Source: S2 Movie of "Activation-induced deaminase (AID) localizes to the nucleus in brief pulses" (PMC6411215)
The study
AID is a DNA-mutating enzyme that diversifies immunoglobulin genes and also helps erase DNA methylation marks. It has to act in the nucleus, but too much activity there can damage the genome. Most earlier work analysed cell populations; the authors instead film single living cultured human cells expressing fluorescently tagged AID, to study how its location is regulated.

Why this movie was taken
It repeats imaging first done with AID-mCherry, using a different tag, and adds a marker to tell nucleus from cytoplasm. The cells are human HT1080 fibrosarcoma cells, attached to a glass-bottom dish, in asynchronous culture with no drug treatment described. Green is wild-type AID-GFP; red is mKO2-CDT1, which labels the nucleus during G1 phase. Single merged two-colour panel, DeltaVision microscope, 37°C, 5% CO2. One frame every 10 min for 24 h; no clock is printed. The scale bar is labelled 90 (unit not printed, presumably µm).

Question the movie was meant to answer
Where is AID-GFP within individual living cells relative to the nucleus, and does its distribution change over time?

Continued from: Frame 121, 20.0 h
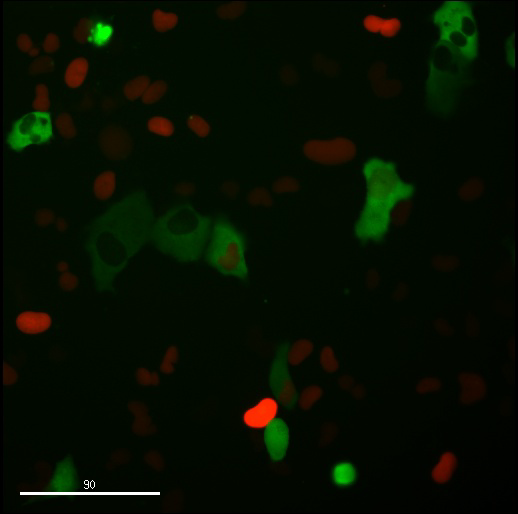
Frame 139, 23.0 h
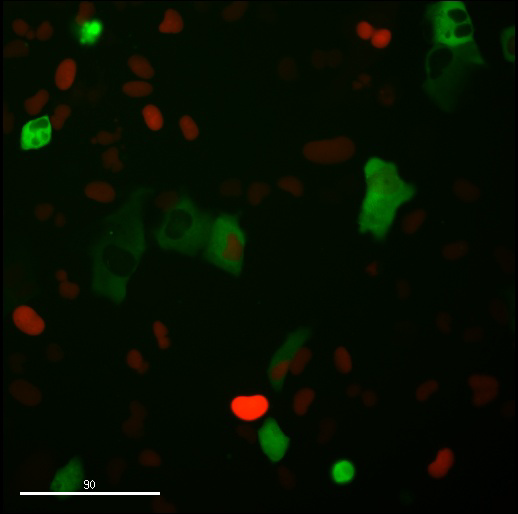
AID stays out of the central nucleus through 23.0 h, about six and a half hours since its last pulse. CDT1 there also stays very low for these three hours, so its loss is real and not a focus change. The loss took much of the day, however, slower than the drop expected at S-phase entry, so whether this cell is in S phase is uncertain. AID exclusion at least persists without CDT1, probably maintained by export and cytoplasmic retention. The left neighbour retracts by 21.5 h, reopening the gap, yet both nuclei stay AID-poor. The lower-right neighbour also keeps less AID in its CDT1-positive nucleus than in the cytoplasm, while the triangular cell holds its near-even level.

The cell with the dim CDT1 disc leaves mitosis: it splits at about 20.3 h, and by about 21 h two irregular nuclear groups appear and gain CDT1, fitting division and G1 entry. Their ragged, fragmented shapes suggest faulty chromosome segregation, perhaps a source of the lobed nuclei seen elsewhere. A faint cell near the upper right may do the same by 23.0 h. Neither has visible AID-GFP, so AID through mitosis remains untested. The bottom-right cell, round for about 13 h, is not simply dividing and may be arrested or dying.

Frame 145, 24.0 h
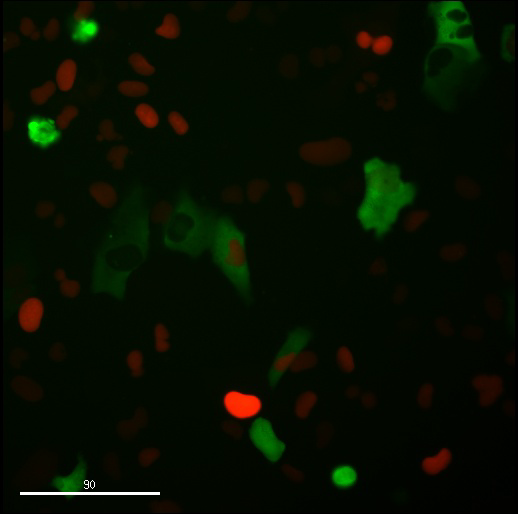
AID stays out of the central nucleus to the end, about seven and a half hours after its last pulse and some six hours after CDT1 there became very faint. Exclusion therefore continues without CDT1, though the slow fade does not securely place this cell in S phase. Its lower-right neighbour stretches into a tapered spindle while its CDT1-positive nucleus remains AID-poor, and the triangular cell keeps substantial nuclear AID.

The bright upper-left cell now collapses, probably by apoptosis. Its AID-poor compartments are still distinct at 23.2 h, but by 23.5 h its surface breaks into bleb-like beads, which persist to 24.0 h. AID showed no nuclear influx beforehand. Those compartments may have included vacuoles as well as nuclear lobes, since the cell was close to death.

Over the day, these cells mostly hold AID in the cytoplasm, with brief, unsynchronized nuclear episodes in some and a lasting near-even balance in another. Several episodes coincided with CDT1 leaking out of the nucleus, so they probably begin with a transient opening of the envelope and end by resealing and export. What opens it, and AID's behaviour through mitosis, remain unseen.

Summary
AID-GFP is mainly cytoplasmic, kept there probably by CRM1 export and cytoplasmic retention, and enters some nuclei in brief, unsynchronized pulses. The left cell of the central trio began with nuclear AID and cleared it by 0.5 h. The central cell took AID in at 0.5 h, partly reversed at 0.8 h, filled again at 1.0 h and cleared at 1.5 h. It pulsed again at 5.2, 8.0-8.7, 9.2-9.3 and 16.2-16.3 h, then stayed AID-poor. The bright upper-right cell was filled from 0.2 to 0.8 h, partly at 8.2-8.3 h and again around 9.0 h. Clearance often took 10-20 min, with reciprocal cytoplasmic gain. The triangular cell instead held AID near-even all day.

At several entries CDT1 fell in the nucleus and rose in the cytoplasm, by about 40% at 0.5 h, and returned as AID left. A transient opening of the nuclear envelope, then resealing and export, is therefore the likeliest cause. Nuclei without visible AID-GFP leaked CDT1 in the same way, so AID is not required. In other cells, interphase ruptures last from minutes to about an hour (PMC8750110). Some nuclear retention is also likely, since AID reached about 1.6 times the cytoplasmic level.

CDT1 faded slowly in the left cell by about 9 h and in the central cell by about 17 h. Two bright cells collapsed, near 11.3 and 23.5 h.

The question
The movie answers clearly that AID-GFP is mainly cytoplasmic in most readable cells and that its distribution changes over time. The 0.0, 0.7 and 1.8 h frames show this best: the left cell goes from nuclear to excluded, and the central cell from excluded to nuclear and back. The 8.0-9.5 h interval shows repeated pulses. Neighbours switch independently, and CDT1-positive nuclei can exclude or contain AID, so G1 alone does not set location.

It answers only partly how common pulses are, because thick cells are unreadable and 10 min sampling could miss short events. CDT1 leakage points to the envelope, but there is no envelope marker, and at 5.2 and 16.2 h CDT1 gave no clear leak or was too faint to test. The trigger and behaviour through mitosis are not answered.

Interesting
1. AID entry coincides with CDT1 leakage in the central cell at 0.5, 1.0, 8.0 and 9.2 h; another movie with the same two markers shows the same pairing. Confidence that the two movements are linked is high, and that the cause is envelope rupture is moderate. Imaging AID-GFP with an inert nuclear reporter and a rupture marker such as BAF or cGAS, with and without CRM1 inhibition, would separate a breach from altered transport.

2. The central trio's lower-right cell has little CDT1 until about 12 h, then builds it up strongly to 24.0 h without a visible division; the dim lower cell does so later. This could be slow CDT1 build-up in G1 or a return to G1 without mitosis. The change is certain in the first cell, the cause is not. A full FUCCI pair and DNA-content measurement would distinguish these.

3. Both collapsing cells were bright for AID-GFP, and no AID-expressing cell was seen dividing. AID-induced damage or general overexpression stress could contribute. Confidence is low. Compare GFP alone and catalytically dead AID-GFP, with caspase and DNA-damage reporters.

